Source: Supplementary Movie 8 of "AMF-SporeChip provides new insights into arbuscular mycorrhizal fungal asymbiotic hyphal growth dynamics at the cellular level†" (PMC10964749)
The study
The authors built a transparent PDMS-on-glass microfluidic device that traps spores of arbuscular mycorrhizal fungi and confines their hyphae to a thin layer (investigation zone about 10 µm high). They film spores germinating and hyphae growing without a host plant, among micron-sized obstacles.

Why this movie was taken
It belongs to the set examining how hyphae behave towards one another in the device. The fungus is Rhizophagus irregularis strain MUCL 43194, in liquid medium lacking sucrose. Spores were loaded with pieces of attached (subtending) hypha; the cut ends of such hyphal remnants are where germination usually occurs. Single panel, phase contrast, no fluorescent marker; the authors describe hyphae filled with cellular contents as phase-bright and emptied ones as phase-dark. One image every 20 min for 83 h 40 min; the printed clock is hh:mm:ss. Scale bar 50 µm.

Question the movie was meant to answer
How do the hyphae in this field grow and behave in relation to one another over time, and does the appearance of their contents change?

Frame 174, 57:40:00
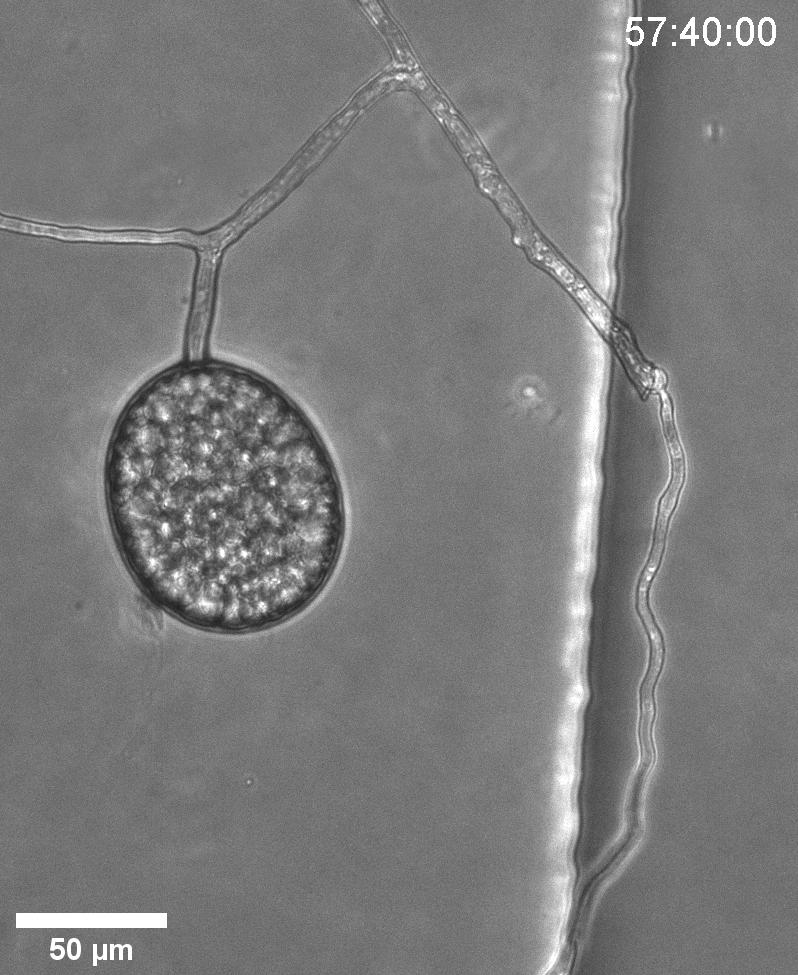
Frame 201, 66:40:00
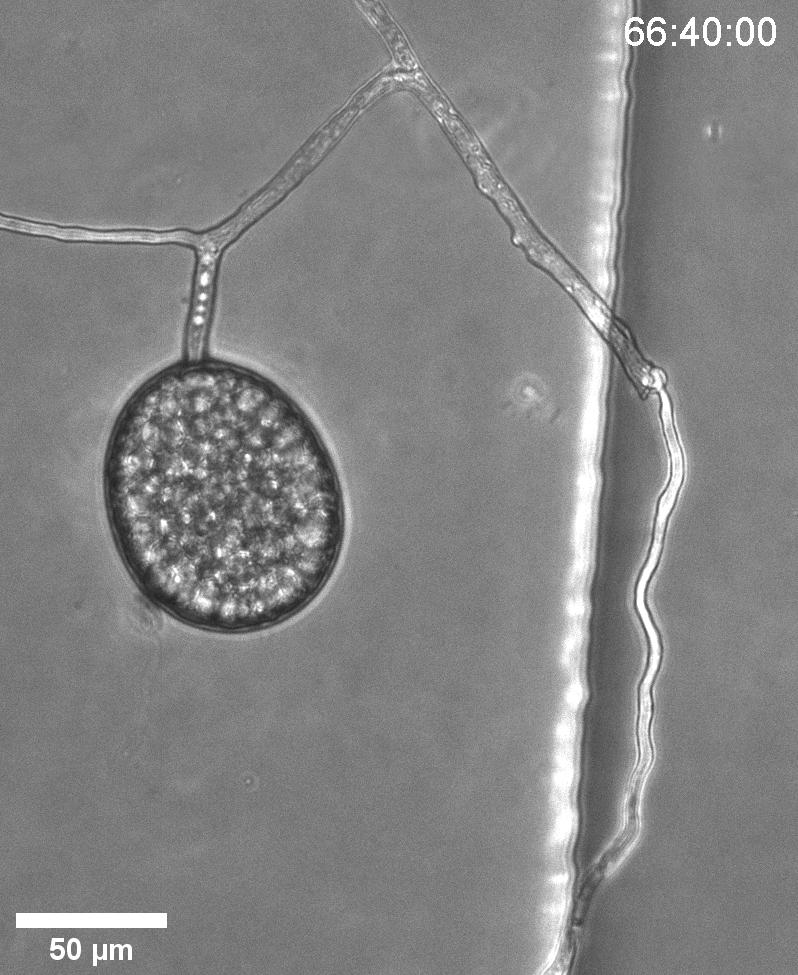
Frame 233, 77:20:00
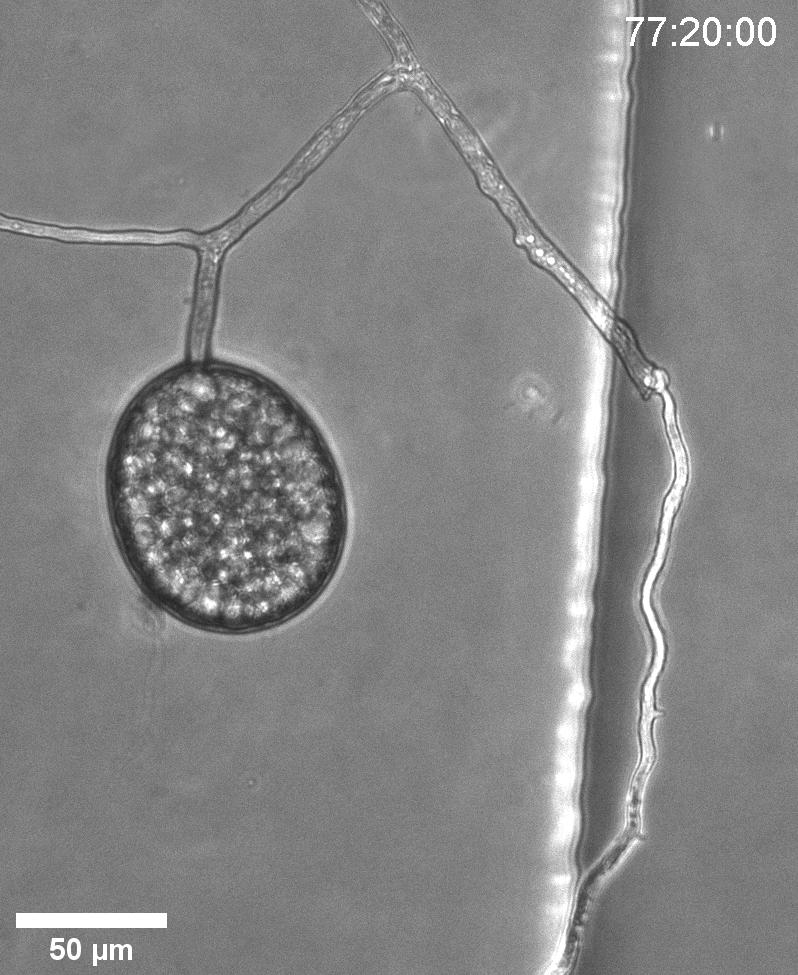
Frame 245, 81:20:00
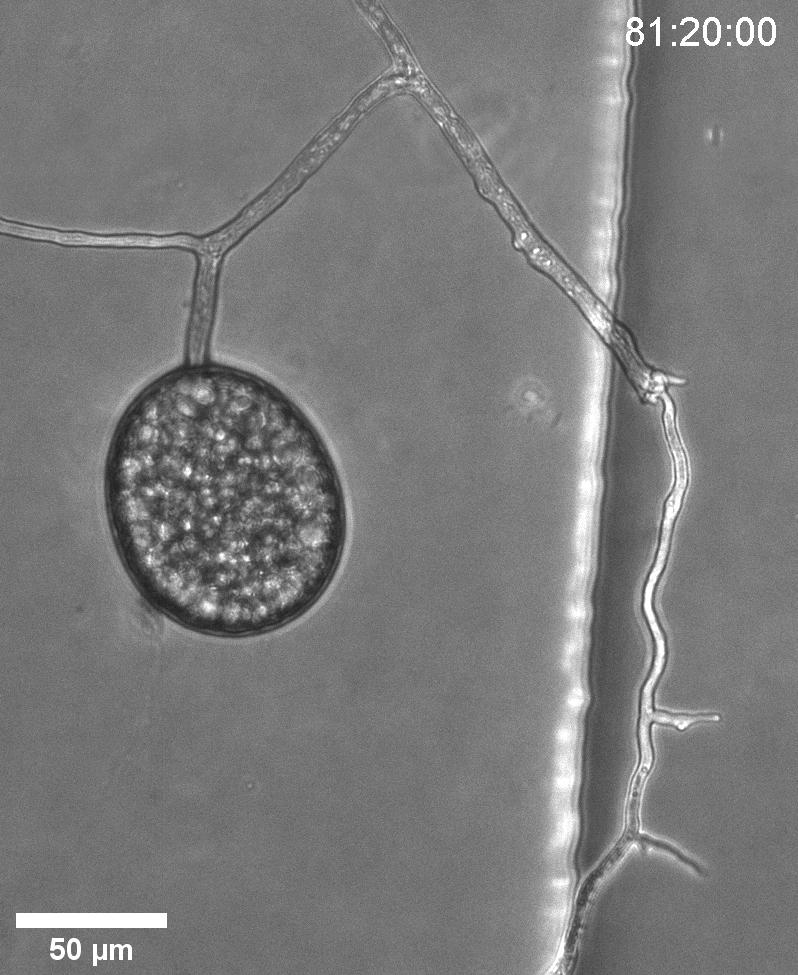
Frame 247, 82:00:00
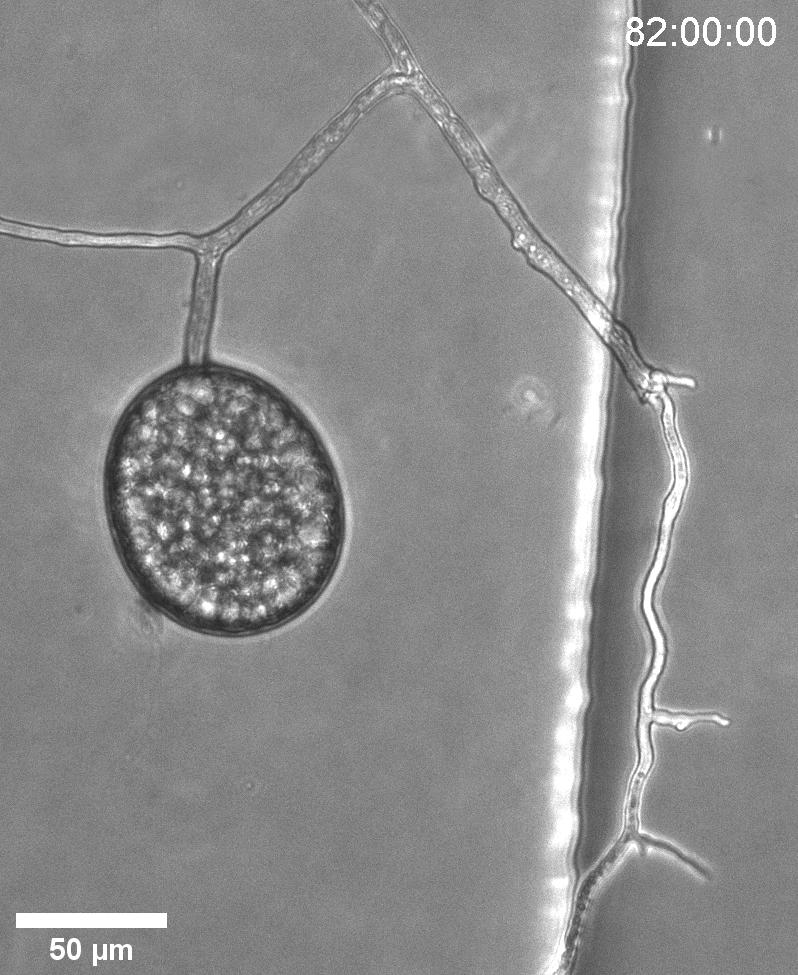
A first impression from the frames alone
The refill is brighter than the original contents and advances at tip-growth-like speed, possibly a hypha growing inside a hypha. Seen: from 62:00 to 69:00 the refilled stretch is clearly brighter than the same stretch at 36:40-54:40, with a sharp front that overruns stranded bodies at a steady rate. Inference: higher phase brightness would fit denser cytoplasm, or a new hypha inside the old tube adding a second wall. A steady 30 µm/h fits apical extension at least as well as bulk flow, which could be much faster. No second wall is resolved, so reoccupation of the old tube remains possible. The lengthwise strands seen earlier in the stump end could likewise be an inner hypha, which would explain how a tip came through a cut end.

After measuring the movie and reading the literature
Emptied fungal tube refills brighter than before
In one filmed event, a fungal thread that had fused with a spore's stalk emptied and then refilled at a steady pace from the fusion side, looking brighter than before, and nothing in the images shows a new thread growing inside the old one.

What could not be tested comes first: there is no wall or membrane stain and no electron microscopy of this event, so the decisive test for an inner hypha cannot be run. All of this rests on one refill in one movie.

Around 14 h a hypha reaches the cut end of a spore's stalk and joins it. At about 57 h it empties within a few frames, leaving bright bodies and septum-like plugs. From about 61 h a bright front leaves the stub beside the fusion bud and moves down the old tube, overrunning them.

The observation holds. The lumen reads 1.48 times background before emptying and 2.02 after, brighter in 12 of 12 bins, with saturation making this a minimum. Background and chamber-edge checks are steady, though my second-hypha control missed its target. One measurement narrows the claim: the young hypha at 38-41 frames already read 1.66-1.86. The refill is clearly brighter than the mature contents, only modestly brighter than the young ones. The front moves at 30.6 µm/h, R2 0.997, about 0.6 of the same hypha's own tip at 52 µm/h.

A hypha inside a hypha is not supported. Width did not shrink in any of 12 bins; it rose about 3%, and no second wall is resolved. Later, round bodies span the lumen and branches are continuous with the outer wall. Front shape helps little: against five true-tip frames as control, the refill is clearly blunter in 3 of 7 frames, unclear in 3, and the measure failed in 1. A thin wall pressed to the old one would be invisible at 0.45 NA. The idea is unlikely, not excluded.

Speed does not favour tip growth. The authors' reversals average 0.2 ± 0.1 µm/min, with an outlier near 0.53. This front, 0.51, is therefore fast for that process but within its reported range. Of four other movies opened, one shows the same emptying, pause and refill, with little brightening; it is also Fig. 6.

The source paper shows this very event in Fig. 5d and describes phase-bright contents pushed from the spore side, followed by branching. It does not, in the passages read, mention that the fused hypha empties first, how fast it refills, or that it ends brighter. That the contents are spore-derived or denser is inference. Strands in the stump are a separate, unresolved matter; R. irregularis tips regrowing through a cut end's septum are already documented.

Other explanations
1. Intrahyphal hypha in the runner (about 0.1). For: steady front; overrun bodies; rate above the typical reversal; true tip and refill front differ by only a few pixels, so a dome is not firmly excluded. Against: width not reduced in 12 of 12 bins; no double wall or gap resolved; speed about 0.6 of the same hypha's tip; later bodies and branches reach the outer wall. Decisive test (wall stain or EM) not available; x20/0.45 NA cannot resolve a thin appressed wall.
2. Focus, exposure or display artefact as the main cause (about 0.02). Against: moving sharp boundary with dark lumen ahead in the same frame; background and chamber edge steady. Local height change or swelling may add to the size of the change; no valid second-hypha control.
3. The runner's own withdrawn contents returning (about 0.03). Against: the front moves away from the stump. Contents are unlabelled, so a mixture is possible.
4. Inner hypha in the STUMP only (separate question, no probability assigned). Lengthwise strands are seen, and R. irregularis tips regrowing through the septum of cut hyphae are documented (PMC7989550). Unresolved.

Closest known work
Nearest: PMC10964749 (opened; source). Same event in Fig. 5d and same class of process in Figs 6-7. Left as new here: only that this fused hypha empties before refilling, the front speed, and the brightness rise over its mature contents, each from 1 event.
PMC7989550 (opened, passages): R. irregularis cut hyphae regrow tips through the septum, fuse and re-establish flow; bears on the stump; no emptying and refilling of the fused hypha in the passages read.
PMC5567307 (not opened; abstract start): intrahyphal hyphae in a Cryphonectria CpSlt2 mutant by electron microscopy.
PMC3098242 (not opened; abstract start): retraction septa leaving empty sections in Ustilago.
Searches for intrahyphal hyphae in arbuscular mycorrhizal fungi returned no relevant case; title and abstract search only.

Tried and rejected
Pixelwise search for bright-dark-bright reversals: dominated by jitter and flicker, ratios near 1 even for the known refill, so discarded. Width in a check picked wrong minima; replaced by a check. Kymograph dimming after frame 230 is sideways shift; peak-tracking gives about 1.9. Front positions at frames 188-190 in a check failed; replaced in a check. Young-runner brightness in a check partly missed the hypha; replaced by a check. The left-hypha focus control in a check did not sit on the hypha. Front detection at frame 194 in a check failed. Script in a check failed on an import. s003 and s010 turned out not to be Movies 2 and 9.

